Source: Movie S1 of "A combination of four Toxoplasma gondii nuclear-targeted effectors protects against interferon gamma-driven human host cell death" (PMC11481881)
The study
The authors infect human and mouse cells with Toxoplasma gondii, a parasite that grows inside a vacuole in the host cell. They add interferon gamma (IFNγ) after infection and test how parasite proteins exported into the host cell affect parasite exit (egress) and host cell survival. MYR1 is part of the complex that exports these proteins across the vacuole membrane.

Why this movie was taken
It is the condition without IFNγ and without Compound 1 (a drug that blocks egress), for comparison with the treated conditions. Human foreskin fibroblasts (HFFs) are infected with type I strain RH parasites lacking MYR1 (Δmyr1). Parasites express mCherry (red). SYTOX green enters cells whose membrane is no longer intact and stains their nuclei (green). Grey is brightfield. Single panel, 10x objective, one image every 10 min; the printed clock runs from 05:00 to 48:10 h, and imaging began 5 h post infection. A scale bar is drawn, but its length is not stated for the movie.

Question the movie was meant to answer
In unstimulated fibroblasts, how do Δmyr1 parasites and their host cells behave over time, and when, if at all, do egress and SYTOX green uptake occur?

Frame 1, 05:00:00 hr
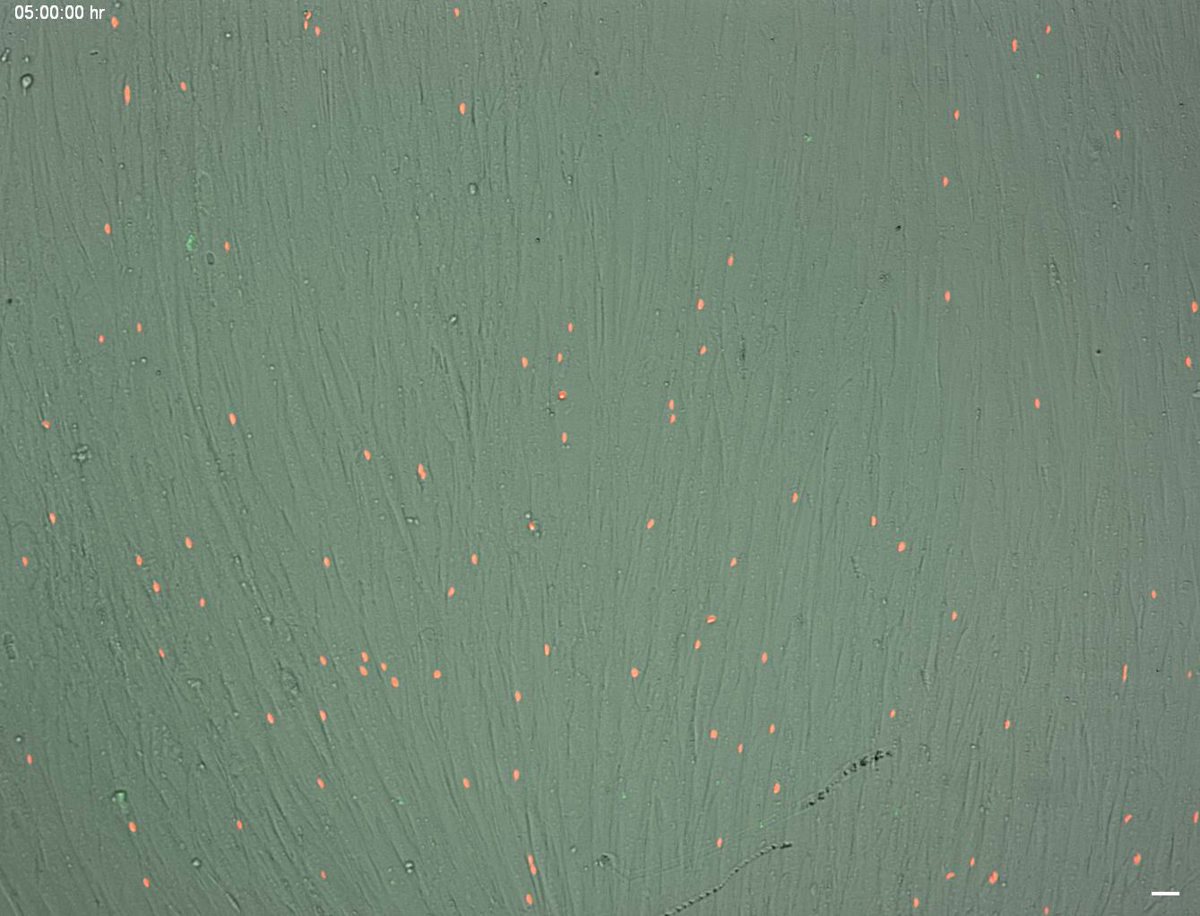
A confluent sheet of human fibroblasts hosts Toxoplasma parasites, each probably sealed in a vacuole that it built from host membrane as it invaded. In such vacuoles RH parasites are known to divide by forming two daughters inside each mother, roughly every 6 to 8 h, until they egress, rupture the host cell and invade neighbours. Wild-type parasites also send effectors across the vacuole membrane through the MYR1 complex, and some of these, such as TgIST, blunt the host's response to IFNγ. Δmyr1 parasites cannot, but with no IFNγ here that defence is not provoked, so the movie tests how far growth, egress and host survival proceed without those exported proteins.

At 5 h the infection is young and the hosts look intact. The mCherry parasites form several dozen small, compact, scattered foci, most probably holding one or two parasites each, as expected before or around the first division; 10x cannot count them. Many foci lie lengthwise along the fibroblasts, as if the vacuoles fit the narrow, aligned cells. The fibroblasts remain flat and spread, and SYTOX marks only a few irregular bodies and specks, probably debris or cells already dead, so infected hosts generally still exclude the dye.

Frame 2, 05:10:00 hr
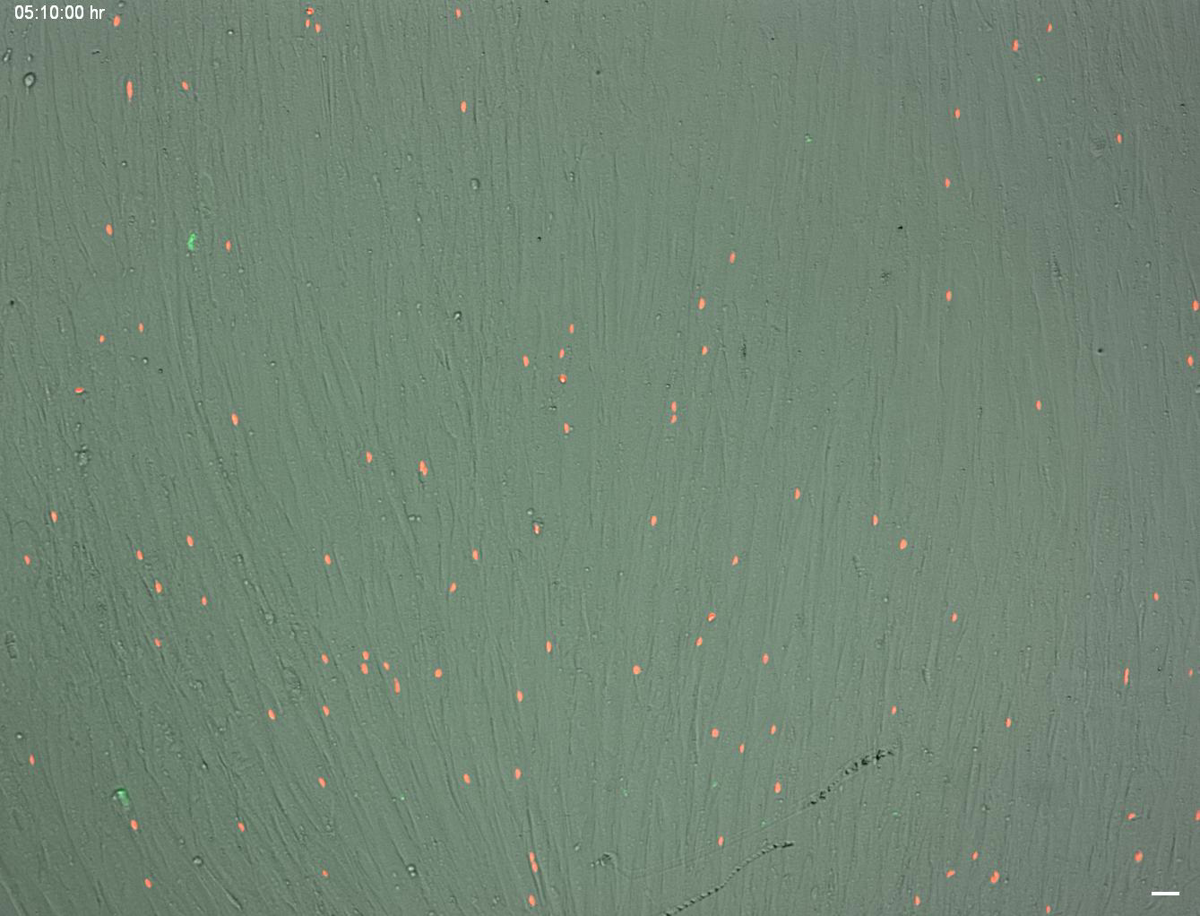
Most parasites stay put and unchanged, as expected of tachyzoites settled inside vacuoles: ten minutes is a small fraction of a division cycle, and their mCherry foci keep the same size and spacing.

One parasite near the edge of the field behaves differently. The focus there disappears from its place, and a similar one appears several body lengths away, now lying across the fibroblasts' long axis. It is most simply the same parasite, probably still outside a host cell and either gliding on its own actin-myosin motor or drifting loosely; one interval cannot separate these. A second focus, in a small group mid-field, shifts a shorter distance along the fibroblasts, which host-cell movement could also explain. My earlier suggestion that each parasite sits in a vacuole therefore probably does not hold for all of them.

The fibroblasts remain spread, and SYTOX still marks only the same few bodies, so there is no sign of egress or new host membrane rupture.

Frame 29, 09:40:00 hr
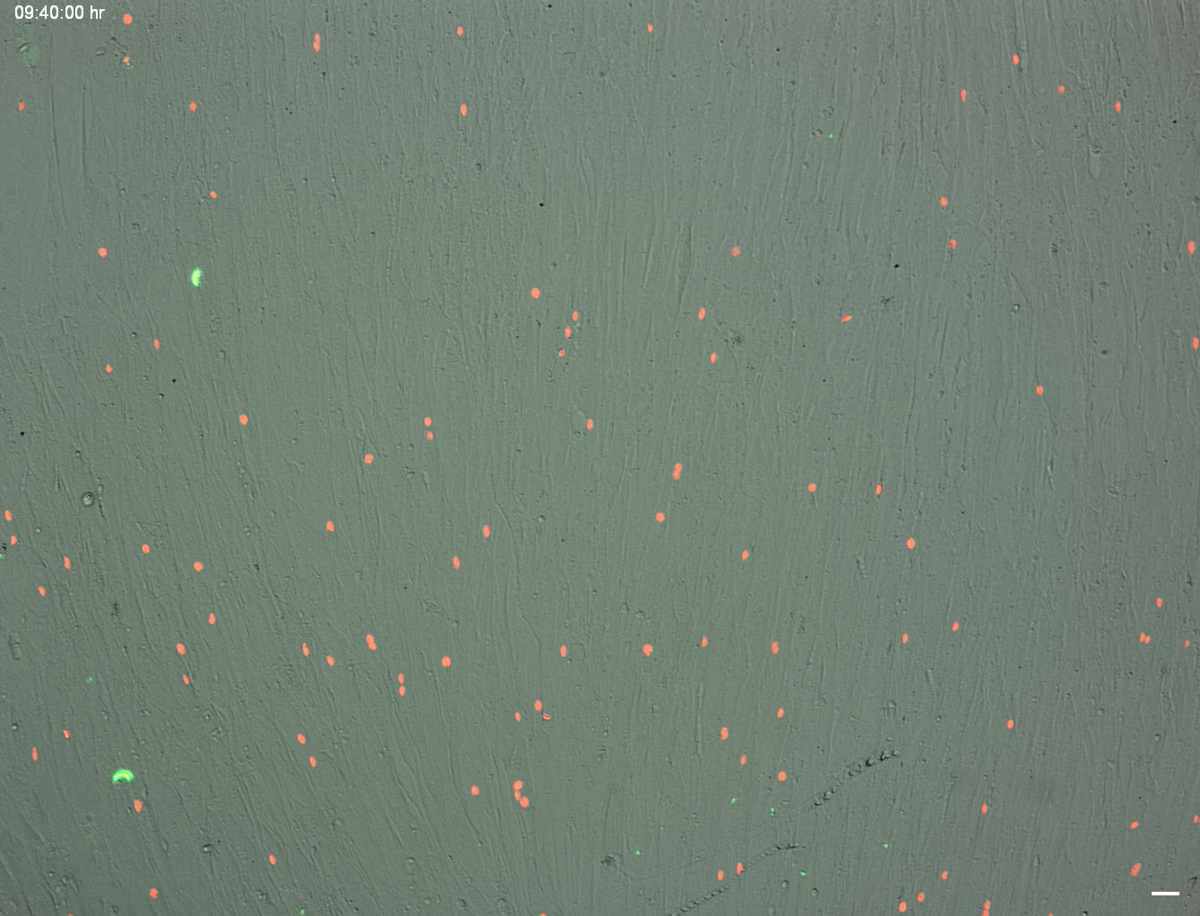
The parasites are probably passing through their first divisions inside intact hosts. Over these four and a half hours most mCherry foci gradually become plumper and rounder, their median area rising by about a third, while their number stays roughly the same. Daughters that remain in one vacuole would give this; individual parasites are not resolved at 10x, and growth before division or a slight focus change could contribute.

Many foci also slide slowly along the fibroblasts' long axis, as host migration or transport of vacuoles within the cytoplasm could carry them. Two pre-existing foci in mid-field draw together and touch, so such a cluster need not come from division. The mid-field focus that shifted earlier behaves differently: by 05:20 it overlaps a neighbour, then it turns crosswise and moves off again, keeping a sharp brightfield edge and failing to plump. It is therefore probably a parasite lying outside a cell rather than a vacuole carried by its host. A few other crosswise foci also travel farther than the rest.

The two larger SYTOX bodies brighten, mostly within the first hour, and become compact crescents, probably nuclei of cells that were already dead. The sheet otherwise excludes the dye apart from small specks, and no focus bursts into scattered parasites, so Δmyr1 growth so far has caused no evident egress or host lysis.

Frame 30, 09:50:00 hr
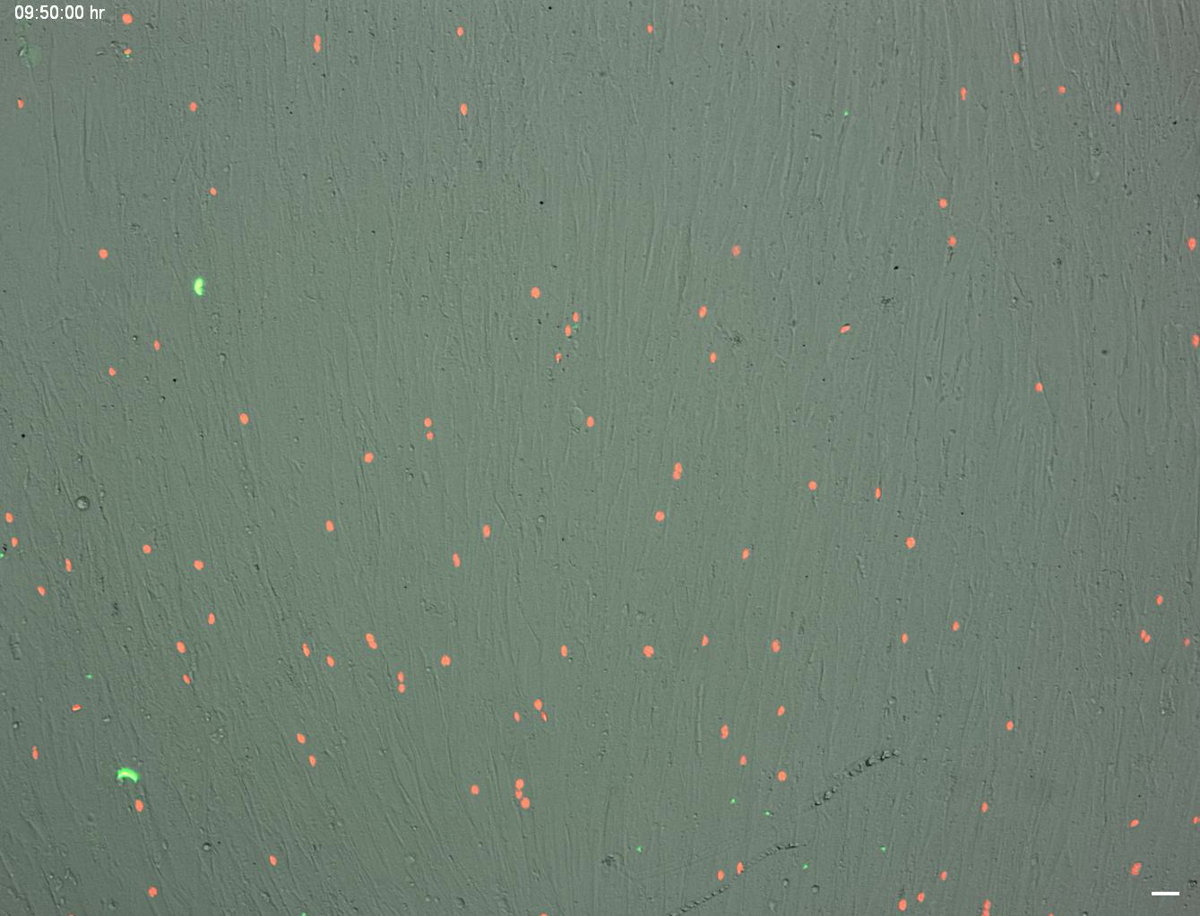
Most Δmyr1 parasites stay in place and keep their size, as expected of tachyzoites growing inside vacuoles; ten minutes is too short to see a further division.

The clearest exception is a single focus near the lower SYTOX body, which moves about two to three of its own lengths and now lies across the fibroblasts. The crosswise focus right of mid-field shifts less. Both now show a sharp bright or dark brightfield edge that the neighbouring foci lack, which fits parasites lying on top of the sheet. That strengthens the idea that a few remain extracellular, although gliding and passive drift still look alike at this interval.

Both SYTOX crescents shift and tilt slightly while adjacent parasite foci hold still, so these dead cells are probably only loosely attached to the monolayer. No other nucleus takes up the dye and no vacuole disperses, so the infected hosts remain intact with no sign of egress.

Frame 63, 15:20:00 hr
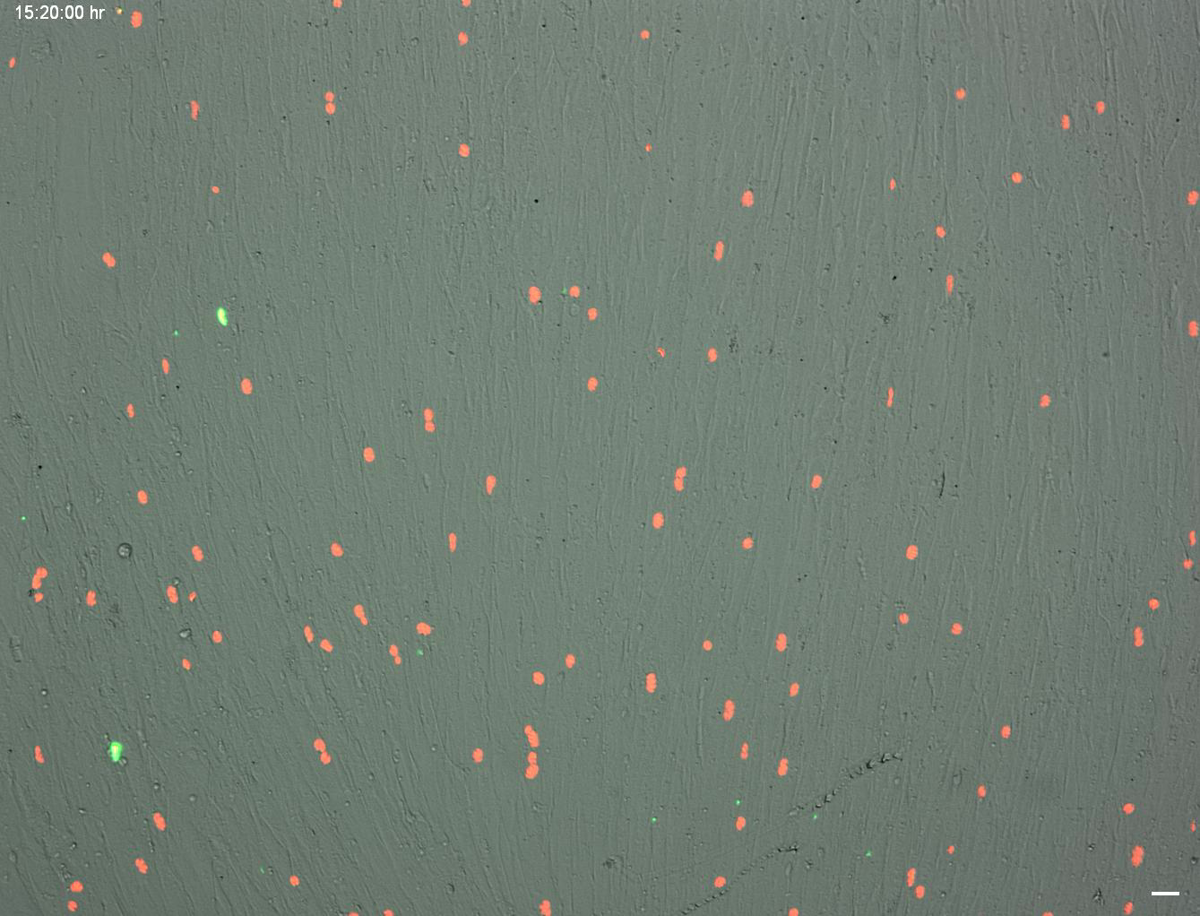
The Δmyr1 parasites keep multiplying inside living fibroblasts. Most mCherry foci enlarge gradually, the median to nearly twice its earlier area, and become oblong or lobed while their number stays about the same, as expected if daughters remain packed in one vacuole. About one more round of division would account for this, though single parasites still cannot be counted. That pace lies within the usual 6 to 8 h cycle, so losing MYR1 causes no obvious block to division here. A modest slowing could be missed without wild type alongside: in other work with a type II strain, parasites lacking MYR1 were less fit than wild type even in unstimulated fibroblasts and formed smaller plaques (PMC11630813).

Some neighbouring foci again draw together, including the pair above and to the right of the lower SYTOX body, so part of the apparent clustering is vacuoles meeting, probably carried by host movement.

A few small, often crosswise foci keep changing place among stationary vacuoles. They have not grown comparably, which supports parasites still outside cells, gliding or drifting.

The lower SYTOX crescent rounds up and both dead bodies wander slightly, yet no new nucleus clearly stains. No large vacuole disperses, so hosts remain intact at 15 h without evident egress.

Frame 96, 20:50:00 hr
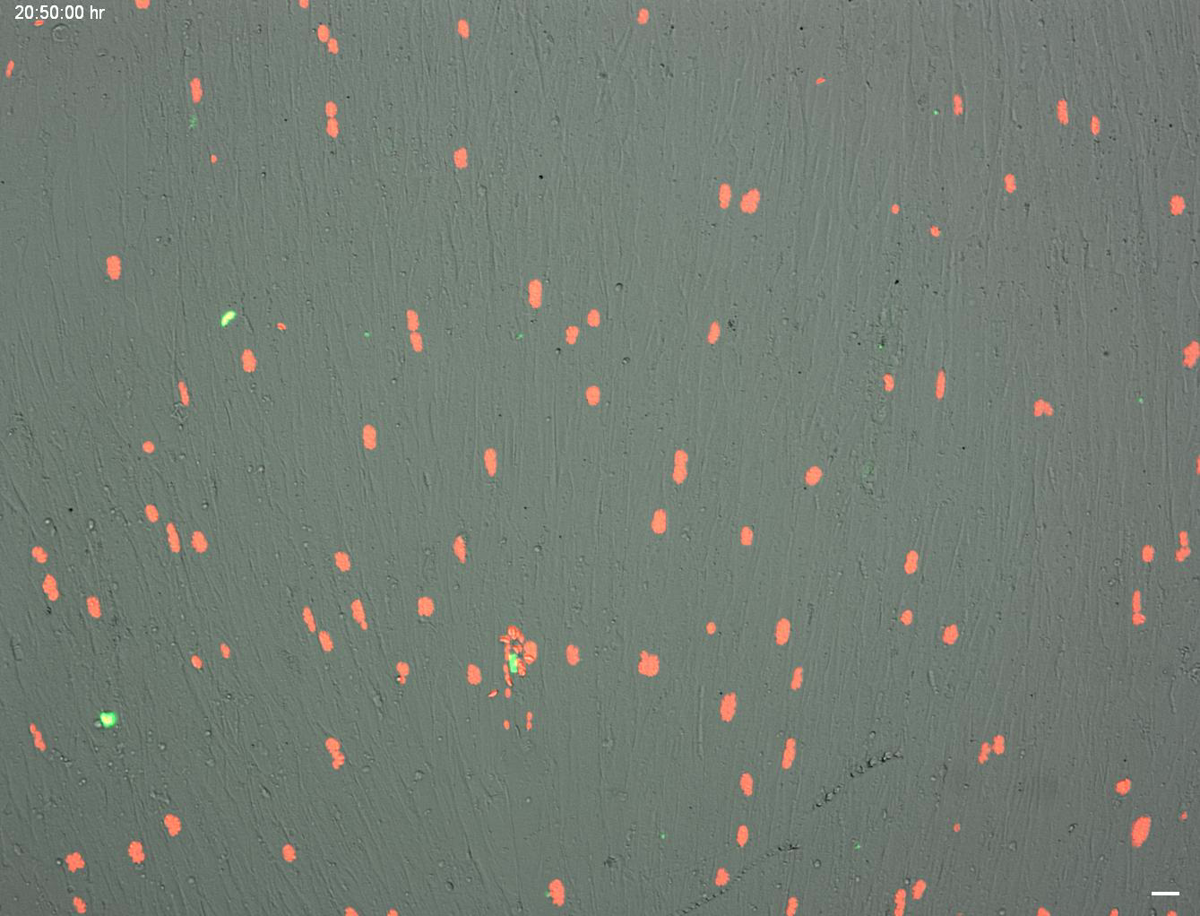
The first host cell has now died and released its parasites. Between 20:30 and 20:40 a tight column of several vacuoles in lower mid-field, which had been drawing together for hours, breaks up into separate, elongated mCherry parasites. A nucleus among them is already faintly SYTOX-positive at 20:40 and bright at 20:50. The column probably occupied one heavily infected fibroblast.

Egress and membrane rupture fall within the same ten minutes, too close to order. Parasites may have ruptured the cell as they left. Alternatively the host failed first, since in other work potassium loss from a damaged host triggers egress (PMC6532924); at about 20 h, early for spontaneous exit, that is plausible. A rounded focus beside the nucleus stays compact, perhaps a vacuole not yet open or one in a neighbouring cell.

Elsewhere most vacuoles enlarge further and gain knobbly, rosette-like outlines, consistent with continued division, and their hosts still exclude SYTOX. A few foci remain small, some of them nearly stationary, so not all are roaming extracellular parasites; some may be stalled or dead. Without MYR1, egress is possible but still isolated.

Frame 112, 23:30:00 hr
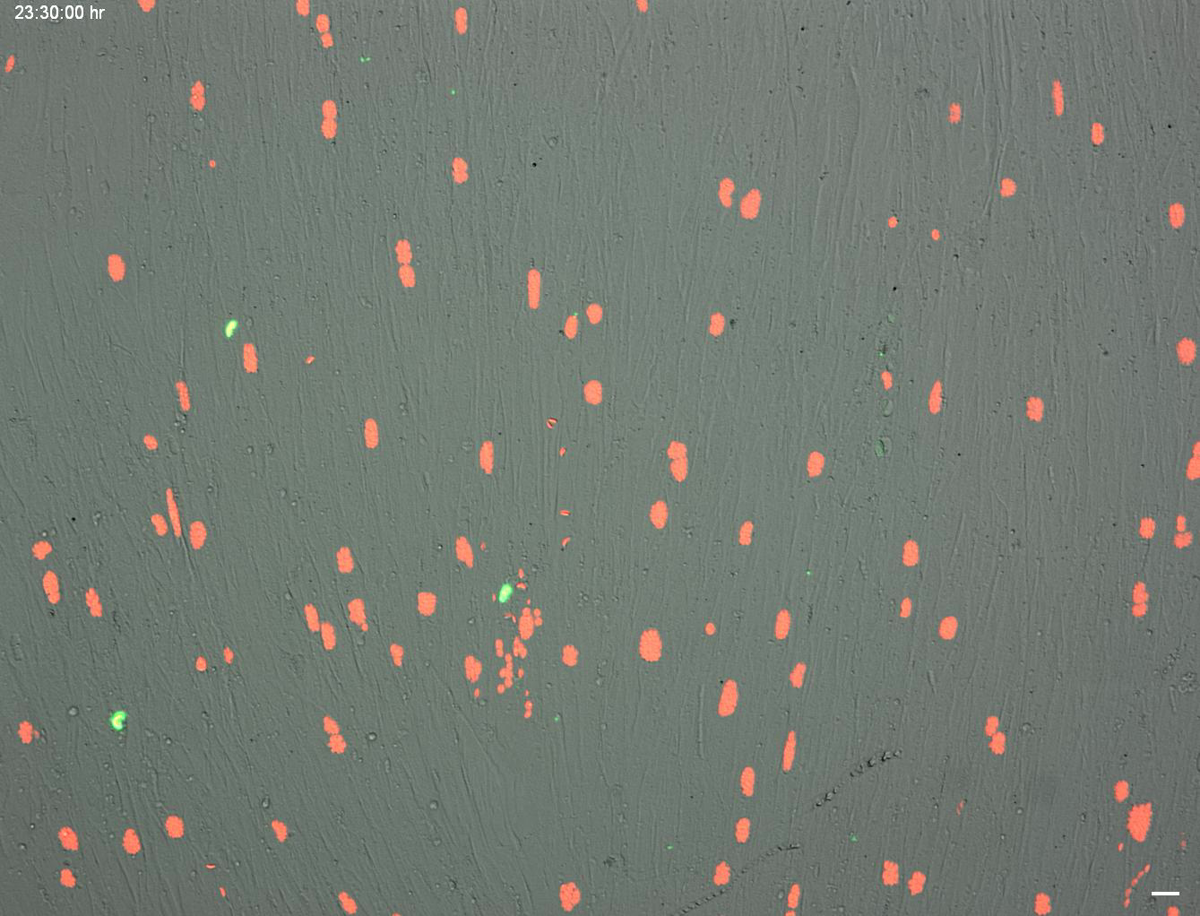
The parasites released from the lysed fibroblast disperse and probably begin to settle in neighbours. Within half an hour of 20:50 the tight burst loosens, then over two hours some elongated parasites string out along the fibroblast axis, the farthest passing many parasite lengths. They keep a crisp brightfield edge, so these are probably still extracellular. Gliding is likely, but the dead nucleus also shifts the same way after about 22:10, so loose drift may contribute. Other parasites stay near the dead cell as plumper, steadier foci, which fits reinvasion, though 10x cannot show entry.

The rounded vacuole beside the nucleus remains compact, favouring an intact neighbouring host. The nucleus brightens by 21:20 as more SYTOX binds its DNA.

A short file of separate parasites now lies near the lower right corner without a newly stained nucleus; they may come from a second egress in or beyond the field. Most other vacuoles enlarge modestly or elongate inside dye-excluding hosts, while several tiny stationary foci still fail to grow.

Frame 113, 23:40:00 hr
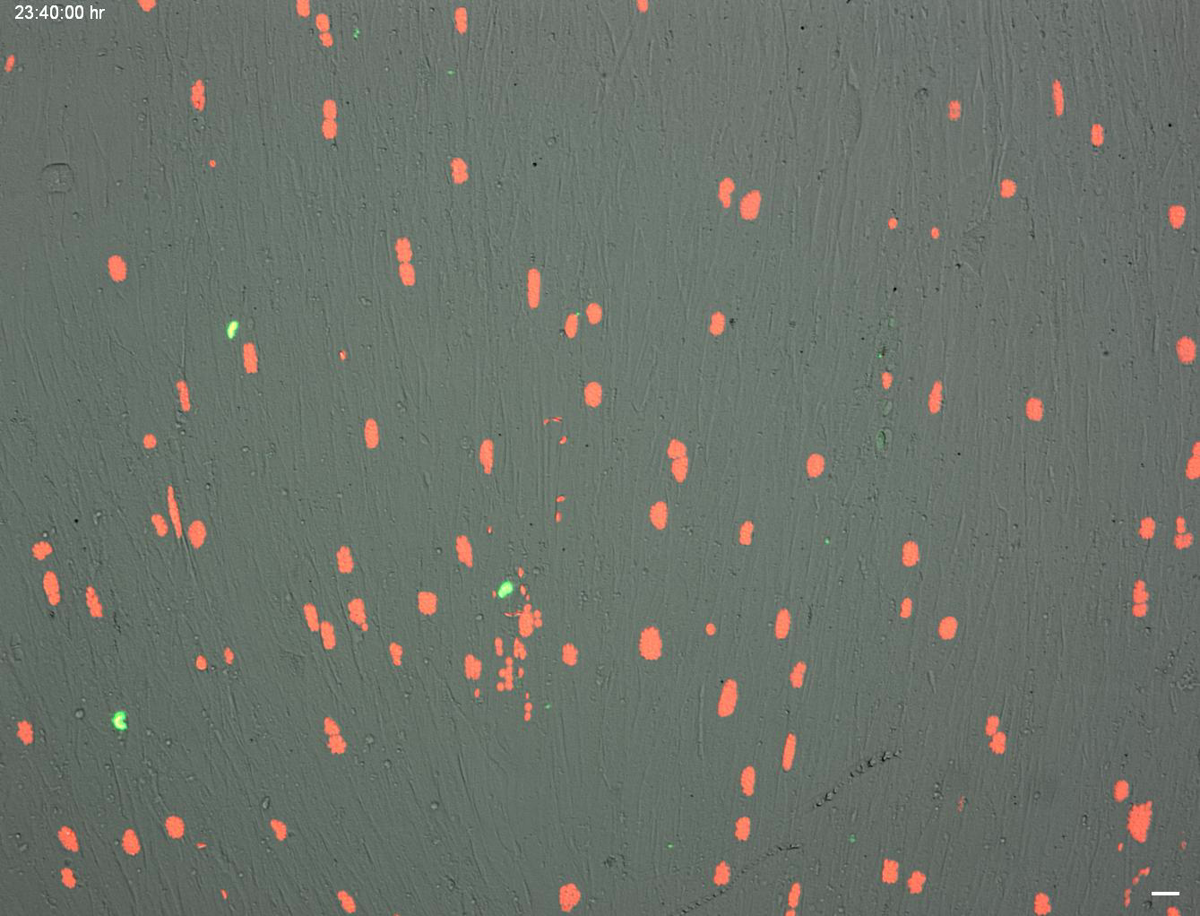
The released Δmyr1 parasites keep moving, each by its own amount, while those that stayed beside the lysed fibroblast hold still. The parasites strung out from the dead cell shift roughly one to two body lengths farther along the fibroblast axis and several turn. The outermost compact focus opens into two slender arcs, probably two parasites that had been lying together. The dead nucleus barely moves, so these parasites are not simply being carried with the corpse. However, loose SYTOX-positive specks elsewhere shift a similar distance the same way, so drift in the medium explains this as readily as gliding, and I would soften my earlier preference for gliding.

The plumper parasites beside the dead cell keep their places, consistent with reinvasion or firm attachment. One crosswise parasite to the upper left travels several body lengths, fitting an extracellular one. The file near the lower right corner also loosens. Other vacuoles are unchanged and no new nucleus takes up SYTOX, so this lysis is not visibly spreading.

